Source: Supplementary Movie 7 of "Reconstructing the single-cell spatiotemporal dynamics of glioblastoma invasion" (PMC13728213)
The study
The authors grow patient-derived human glioblastoma cells in the brains of nude mice, cut 300 µm brain slices, keep them in culture and film the tumour cells for days by confocal microscopy.

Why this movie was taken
It gives qualitative examples of tumour cells near blood vessels, in two patient models, U3013MG and U3180MG; no drug is mentioned. It opens with side-by-side time-lapses (U3013MG left, U3180MG right), each with its own clock in hours: green, GFP tumour cells; red, tomato lectin-DyLight 594, which labels vessels and also microglia/macrophages. Time-lapses are 122 frames (U3013MG) and 178 frames (U3180MG). Stained z stacks are also shown (150 and 180 planes, 0.2 µm step), with Hoechst for nuclei (apparently blue) and CD13 for pericytes; the CD13 colour is not stated. The last frame is a 3D view without a clock. Arrows mark individual cells traced back in the time-lapse. The small coloured dots in the first frame are not explained. No scale bar is visible in the frames seen.

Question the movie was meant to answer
How do tumour cells of each model behave around blood vessels, and how are they positioned relative to vessels and pericytes?

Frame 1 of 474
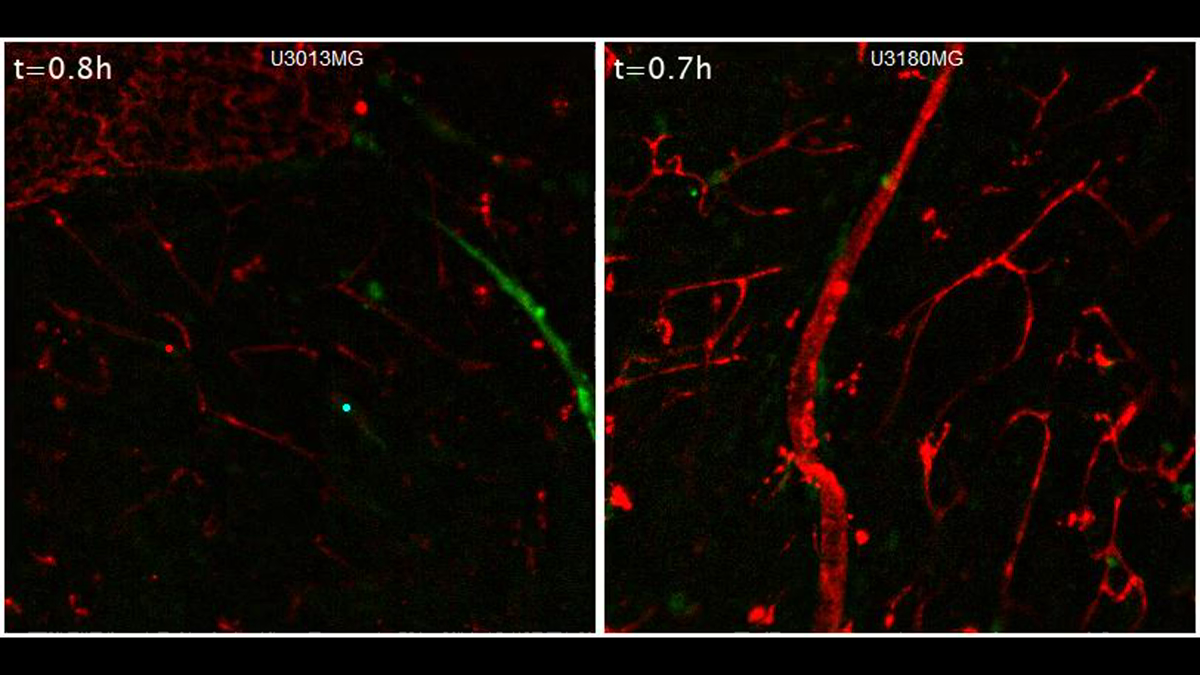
Human glioblastoma cells are spreading through living mouse brain slices, where blood vessels can serve as scaffolds for invasion. A vessel consists of an endothelial tube wrapped by basement membrane and pericytes, with astrocyte endfeet outside. In other studies, glioma cells grip this matrix through integrins and migrate along it, while others travel through the parenchyma or along white matter. The cut slice has no blood flow, so the vessels offer adhesion and local signals rather than perfusion. The experiment asks which route each patient's cells take, and whether they contact the vessel wall and its pericytes.

At the start, GFP tumour cells are sparse in both models. In U3013MG, most GFP lies in one long, narrow strand with brighter swellings, probably elongated cells aligned end to end. Little lectin runs along it, so the strand could follow a fibre tract or tissue boundary as easily as a vessel. The dense lectin meshwork nearby may be choroid plexus or meninges. In U3180MG, lectin outlines a large vessel and branching capillaries, with faint GFP cells flanking the large vessel and others scattered near capillaries. The compact lectin-positive bodies off the tubes are probably microglia or macrophages. A single time point cannot show whether any cell is migrating.

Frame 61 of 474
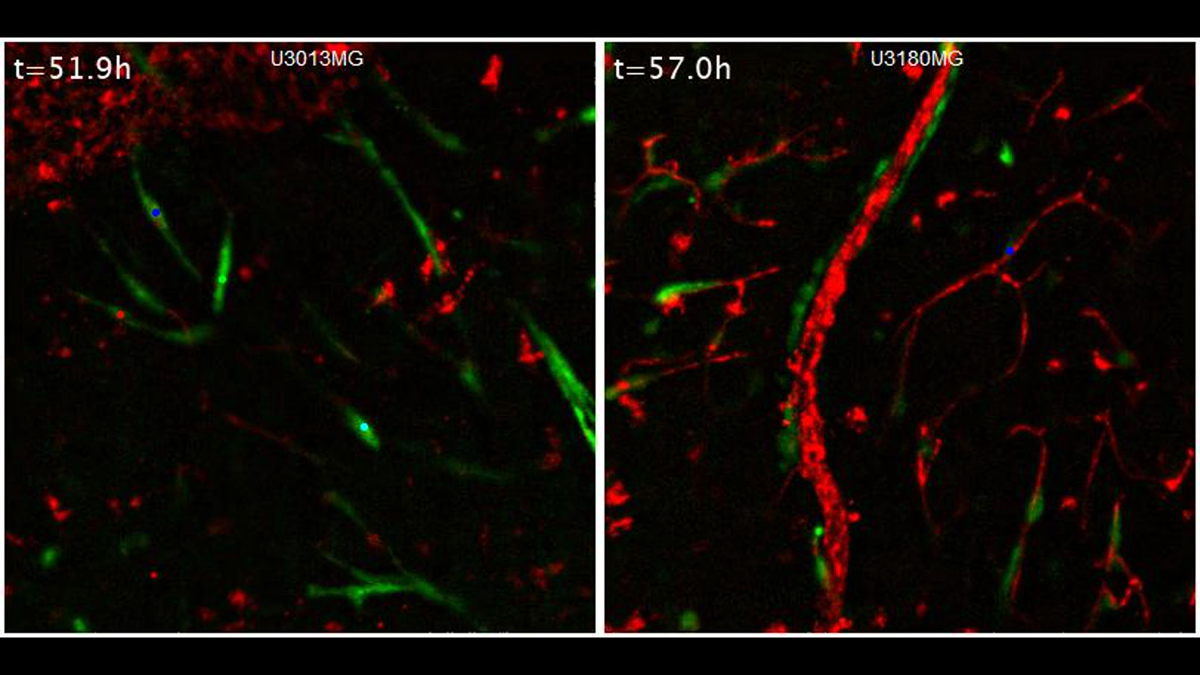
The two models now diverge in how they occupy the tissue. U3013MG cells behave mostly as individual spindles in the parenchyma, often away from lectin-positive tubes. Many of them, and the branches of the strand, appear together between two consecutive frames at about 32 h while vessels and lectin-positive bodies change too, so the imaged plane probably shifted and revealed cells already present. Later gains are more gradual and fit cells arriving. The strand breaks apart by 51.9 h, so it is probably a shared path with cells coming and going. The coloured dots follow cells and probably mark tracks; the cyan-marked cell brightens but barely travels.

U3180MG cells stretch along the large vessel's flanks and along capillaries, consistent with adhesion to the perivascular matrix, although contact is not resolved here. Migration, division and focus could all contribute to the added GFP.

Lectin-positive bodies, probably microglia or macrophages, shift and change shape beside tumour cells. Meanwhile the large vessel becomes beaded, and lectin on most U3013MG capillaries falls to roughly half before the plane shifts. Vessels in hippocampal slice cultures can keep their structure without flow (PMC3042620), so this may be lectin loss rather than vessel loss, and missing lectin does not prove a cell is off-vessel.

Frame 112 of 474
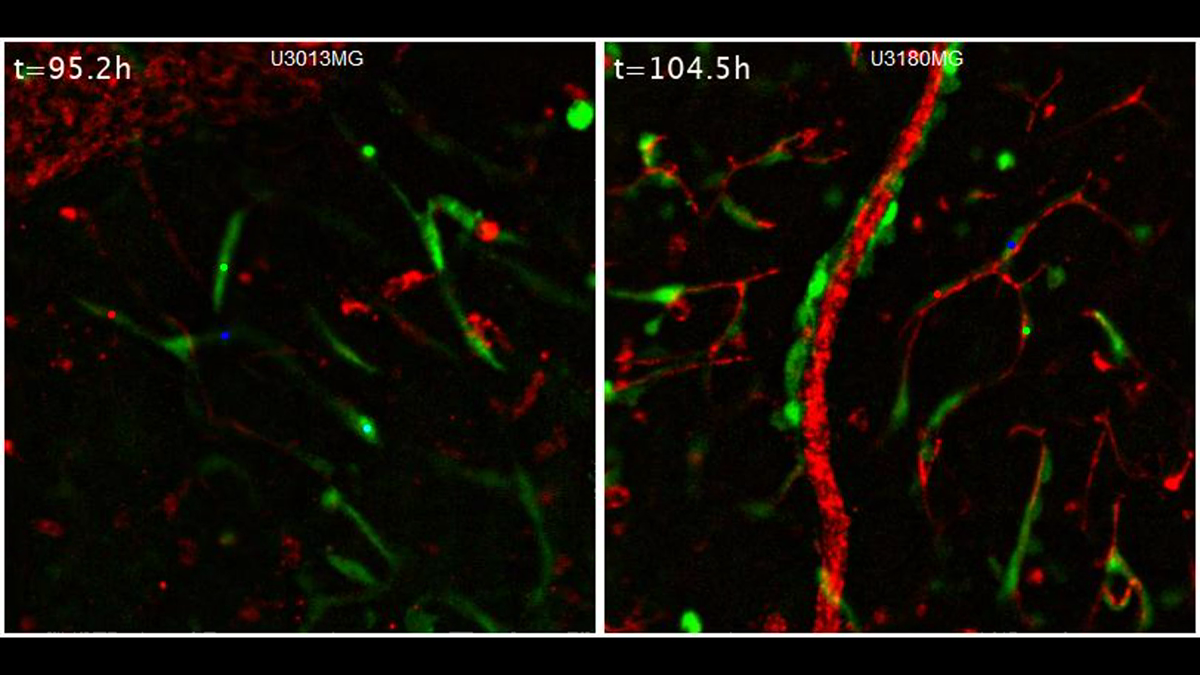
The two models now differ in movement as well as position. U3013MG cells are exploratory: the blue-marked spindle advances through parenchyma with brief retreats, while the green-marked cell contracts to about a third of its length, stays rounded for about 2 h (82.5–84.2 h), then re-elongates and bends. Its total GFP stays similar and one spindle re-emerges, so this looks more like repolarisation than division. At the field's edge, a strand extends toward the dense lectin meshwork. At about 83 h a thin process leaves its thickened tip and points back; by 85 h GFP has shifted round the bend into that arm, as if the leading cell turned a corner. A gap opens farther back near 86 h, and the trailing spindle slides away in the opposite direction, out of view by 95.2 h, so the strand was several cells. Lectin-positive cells, probably microglia or macrophages, touch the bend, but cause is unproven. The red- and cyan-marked cells barely travel. One GFP cell stays round for about 14 h, longer than typical mitosis, so it may be dying.

U3180MG cells remain on their vessels: GFP-covered area more than doubles and forms a nearly continuous sleeve along the large vessel, and the blue-marked cell holds its capillary branch point. This persistence strengthens the case for perivascular adhesion; division or recruitment could both add cells.

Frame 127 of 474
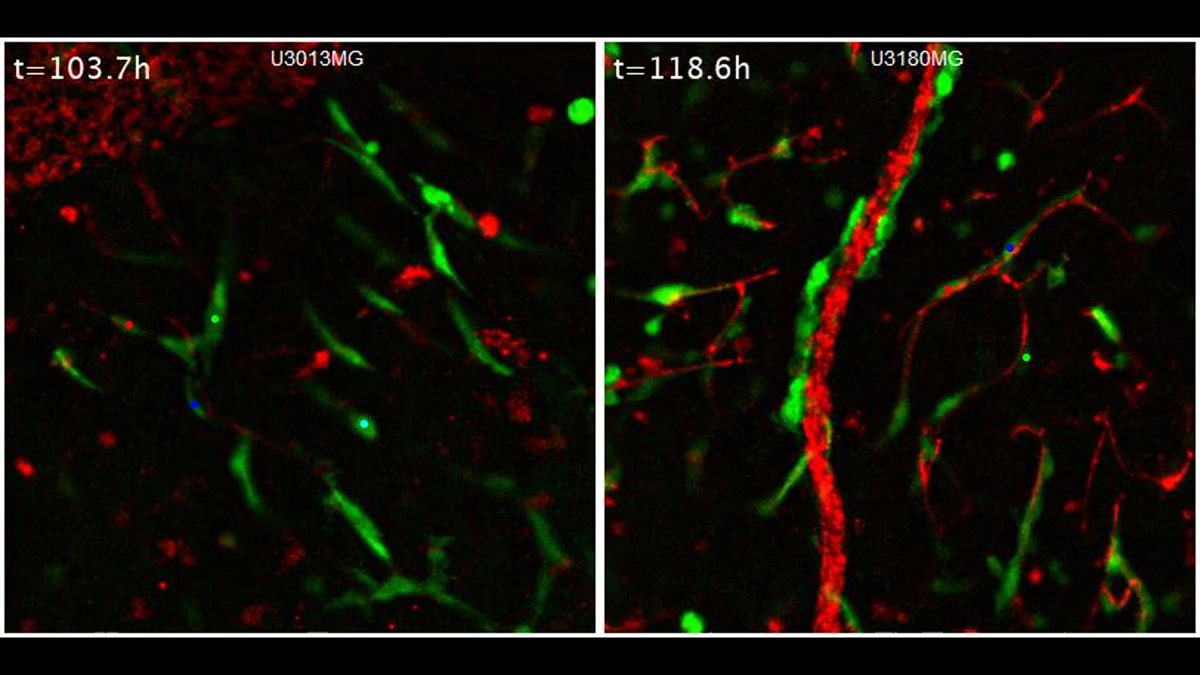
U3013MG cells can also engage vessels, not just parenchyma. The blue-marked cell reaches a junction where thin lectin-positive tubes meet by about 99 h, then turns and follows one of them by 103.7 h. The green-marked cell advances toward the same junction. A capillary may offer matrix to grip, but contact is unresolved, so both cells may simply be sharing a tissue gap. The cyan-marked cell still stays put. The hairpin's two arms come apart as distinct spindles, which fits a strand built of several cells. One arm becomes lobed beside a lectin-positive body, then re-elongates, which argues against lasting damage. U3013MG's recording ends at 103.7 h; its later stillness is a held image, not arrest.

U3180MG cells mostly slide or hold along vessels: the green marker shifts down its capillary, the blue one keeps its branch point, and the large-vessel sleeve persists. GFP also brightens along a thin lectin-positive side branch of the large vessel, visible since the start, until a slender cell or process lines it by 118.6 h. This cell has probably left the main wall, or arrived from outside, by following a branch, so U3180MG cells appear to use branches as routes too.

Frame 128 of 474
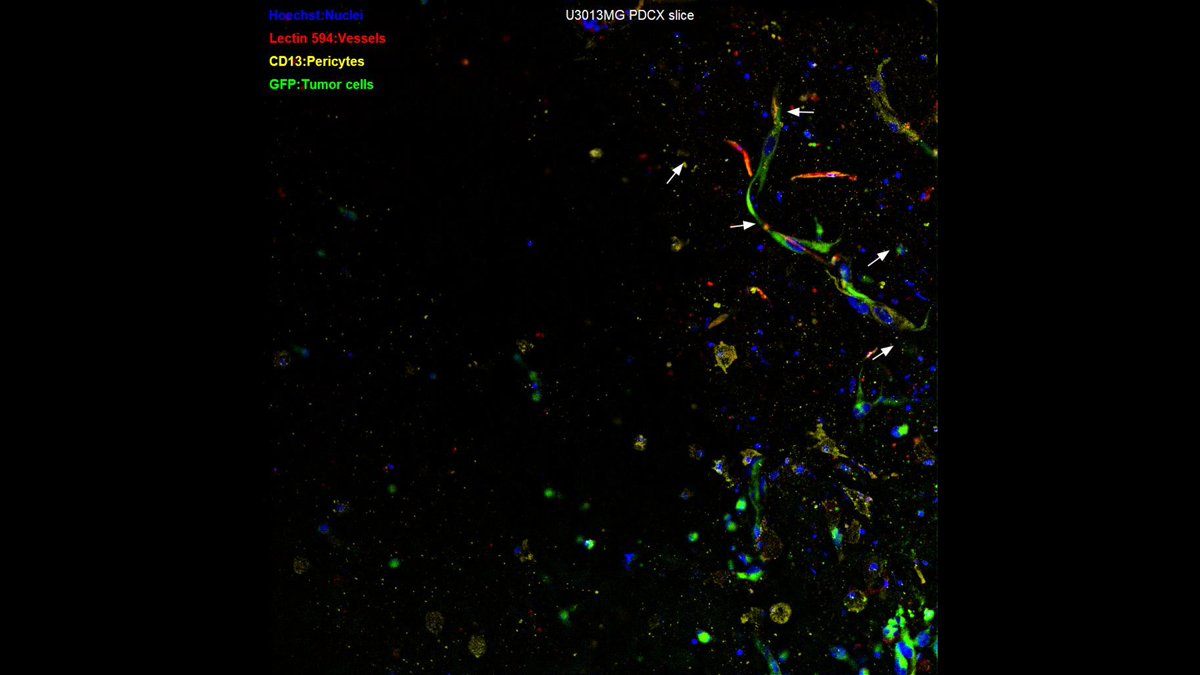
The film now moves from time to depth: this is one optical plane of a stained U3013MG slice, so changes in the following planes will show anatomy rather than migration. Arrowed cells were traced back to the time-lapse, but several arrows point to little GFP here, so those cells probably lie deeper.

At this resolution, some U3013MG cells align closely with the microvasculature. A spindle with a large oval nucleus reaches a capillary segment at its tip, and a thin curved process leads toward a second cell whose body lies along a fine lectin-positive thread. This supports vessel engagement over a merely shared tissue gap, though one plane cannot prove contact. CD13 overlaps lectin on short capillary pieces, consistent with pericyte cover. CD13-like signal also lies along GFP cells farther down the chain, perhaps from an adjacent pericyte or tumour-cell expression; GFP over lectin can look the same in this merged image, so CD13 is secure only where GFP is absent. Isolated rounded or ruffled CD13-positive cells are probably macrophages, which carry CD13 (PMC3766993), or detached pericytes, so CD13 alone does not define a vessel wall.

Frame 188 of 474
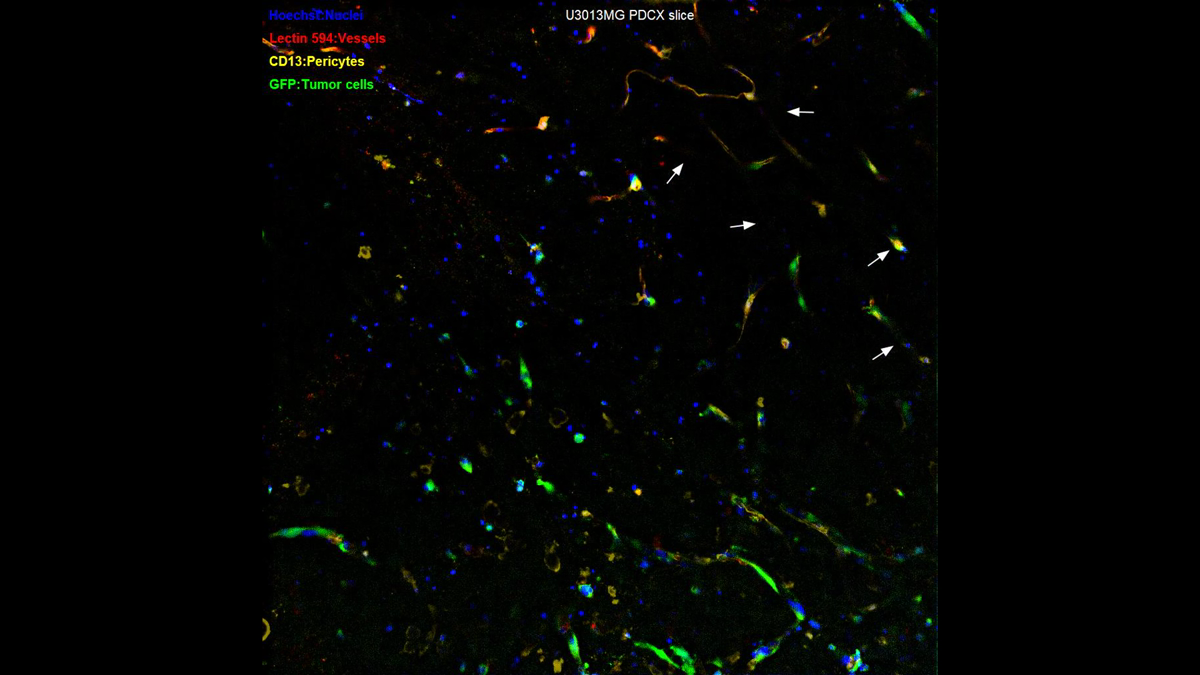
Following U3013MG through roughly 24 µm of depth (150 planes shown in 75 frames) shows many of these tumour cells running alongside capillaries, so this model is more perivascular than the time-lapse suggested. In the arrowed chain, a lectin-positive thread runs between the spindles. Deeper, an elongated GFP cell lies against a curved, CD13-lined capillary, its nucleus stretched along the same axis. A packed bundle of GFP cells encloses a fine CD13-like line, and similar lines run beside the train of spindles below it. Two arrowed cells poorly seen before gain GFP in deeper planes, as predicted.

CD13 often forms a fine line beside GFP cells and continues past them along lectin-positive vessels. This favours pericytes over tumour-cell CD13, and probably places tumour cells on the pericyte-covered outer wall, though optical overlap prevents proof of contact.

The isolated CD13-positive cells pass from ruffled patches to closed rings and then mostly fade: they are rounded cells, probably macrophages, not vessel cross-sections. They and the round GFP cells thin out with depth, perhaps reflecting stress near the cut surface.

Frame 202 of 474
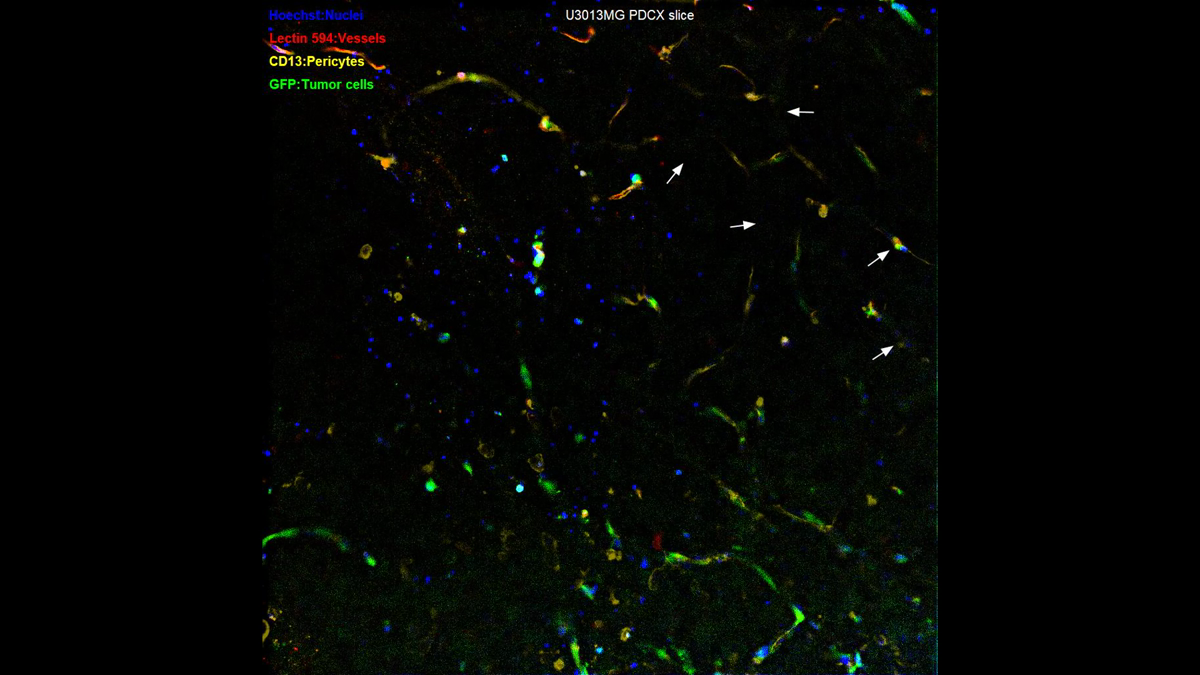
Over roughly 6 µm more depth, U3013MG cells keep following the microvessels, and successive planes show that some lie along them over distance rather than merely crossing them. In the lower chain, the bright spindle beside the CD13-lined capillary dims while GFP beside the adjoining CD13-positive segment strengthens. At the far bend, GFP cytoplasm replaces a mostly nuclear profile, as expected when the plane passes through a tilted cell. GFP also flanks a CD13-positive capillary fork, where branching vessels could offer a choice of routes.

Not every vessel is occupied. A spindle-shaped CD13-positive cell with little GFP, probably a pericyte, gives off a slender process that joins a deeper capillary segment, supporting pericytes as the main source of these fine lines. A broad, arched CD13-positive vessel also enters the plane; its weak GFP may be a tumour cell or spectral overlap, as background is rising too.

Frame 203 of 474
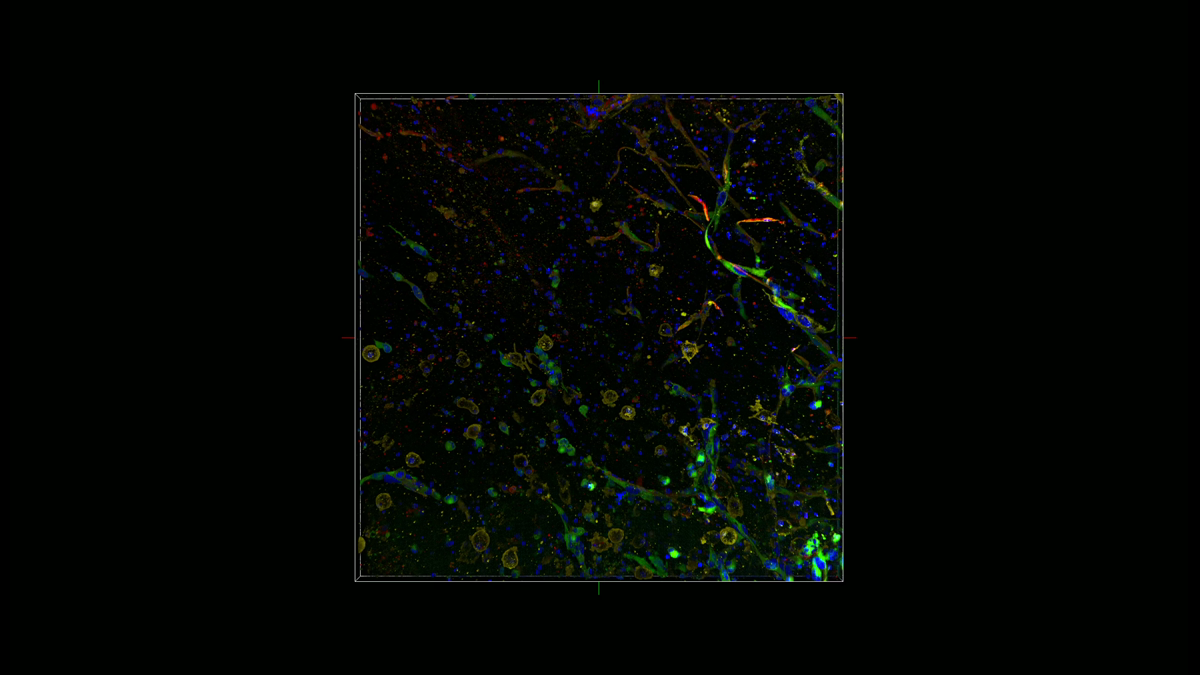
No biological time passes here: the separate planes are now assembled into one volume, recognisable as the same U3013MG slice by its arched CD13-positive vessel. In depth, spindles that looked isolated join into long, branching trains. Along the previously arrowed chain, GFP cells with large oval nuclei line up end to end beside a thin lectin- and CD13-positive thread, consistent with several cells sharing one microvessel as a track. Nearby slender vessels and two strongly lectin-positive segments carry little GFP, so U3013MG cells occupy the vasculature selectively.

Elsewhere, a multinucleated-looking bundle, probably many closely packed cells, branches with little vessel marker visible in this view. The single planes showed a fine CD13-like line inside it, so it may be wrapped around a thin capillary that the projection hides beneath GFP.

The isolated CD13-positive cells appear as whole, ruffled spheres with nuclei, separate from vessels, which supports macrophages over capillary pericytes. Wall contact still needs side views.

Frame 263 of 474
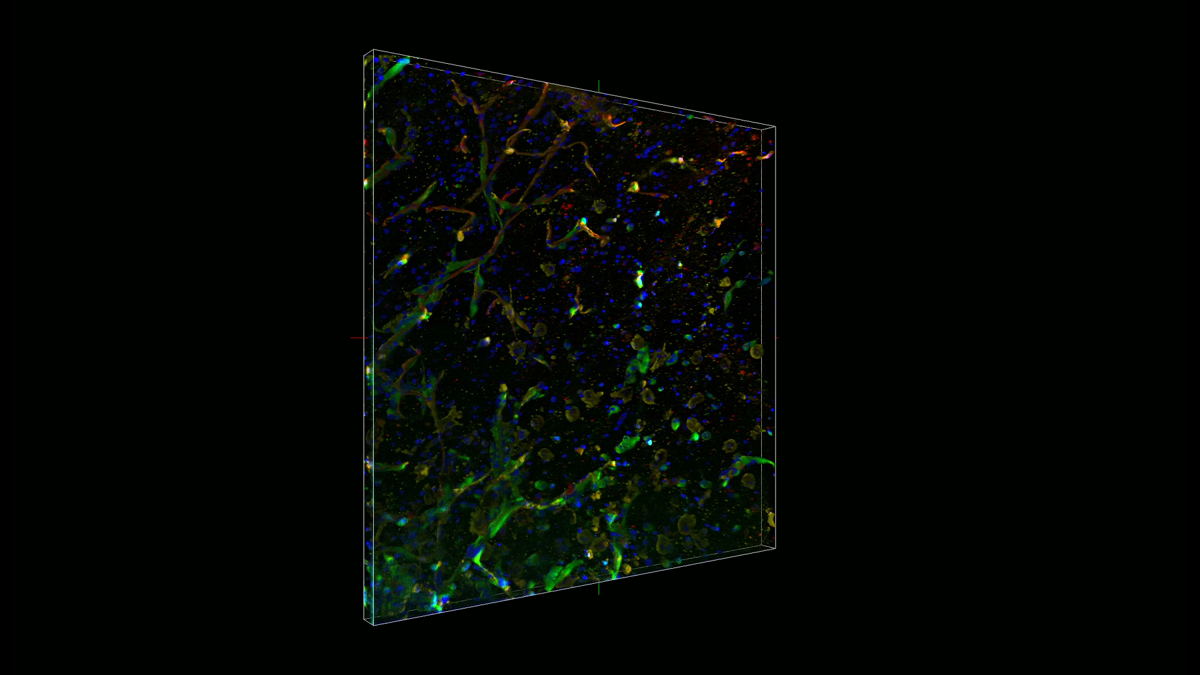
No tumour cell moves here: the fixed U3013MG volume is turned until its deeper face comes forward, and this strengthens the case for vessel-guided organisation. From behind, GFP cells hug a branching CD13-positive microvessel over a long distance, with elongated bodies following its forks. The long GFP train beside the multinucleated-looking bundle shows patches of lectin- and CD13-like signal along its length, agreeing with the fine lines seen there in single planes. It probably follows a thin capillary, although spectral overlap could contribute.

The two bright lectin-positive segments and the large ruffled CD13-positive cells look weaker from this side, fitting their position nearer the opposite face. Those rounded cells could be macrophages gathered at injured tissue near a cut surface.

The side-on views keep GFP and vessel markers close together, but crowding prevents a clear view of the boundary. Proximity is supported; direct attachment to endothelium, pericytes or basement membrane is not resolved.

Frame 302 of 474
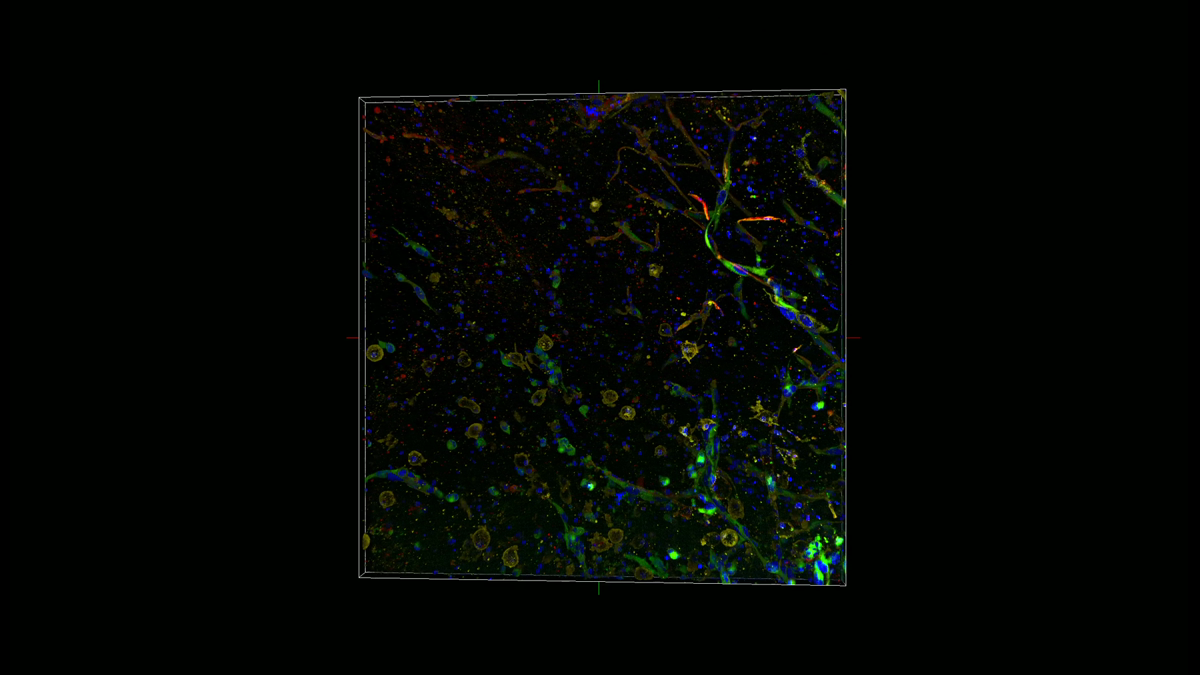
The fixed U3013MG tissue does not change here; turning it edge-on and back to its first face tests whether tumour cells and vessels are truly neighbours in depth. In the arrowed chain, the thin lectin- and CD13-positive thread stays between or beside the elongated GFP cells across the oblique and face-on views. Structures at very different depths should slide apart as the angle changes, so chance overlap is now a weaker explanation. The cells probably share the perivascular space, stretching along its matrix, although the crowded edge-on view shows no clean tumour-pericyte boundary.

Association still varies between cells. The two strongly lectin-positive segments reappear with little GFP along them, while several spindles lie away from obvious vessels. The long lower train again shows little vessel marker from this side; its fine CD13-like lines lie deeper, so this view hides its probable capillary rather than arguing against one.

The rounded CD13-positive cells regain crisp outlines around nuclei, fitting their position nearer this face, and remain probable macrophages.

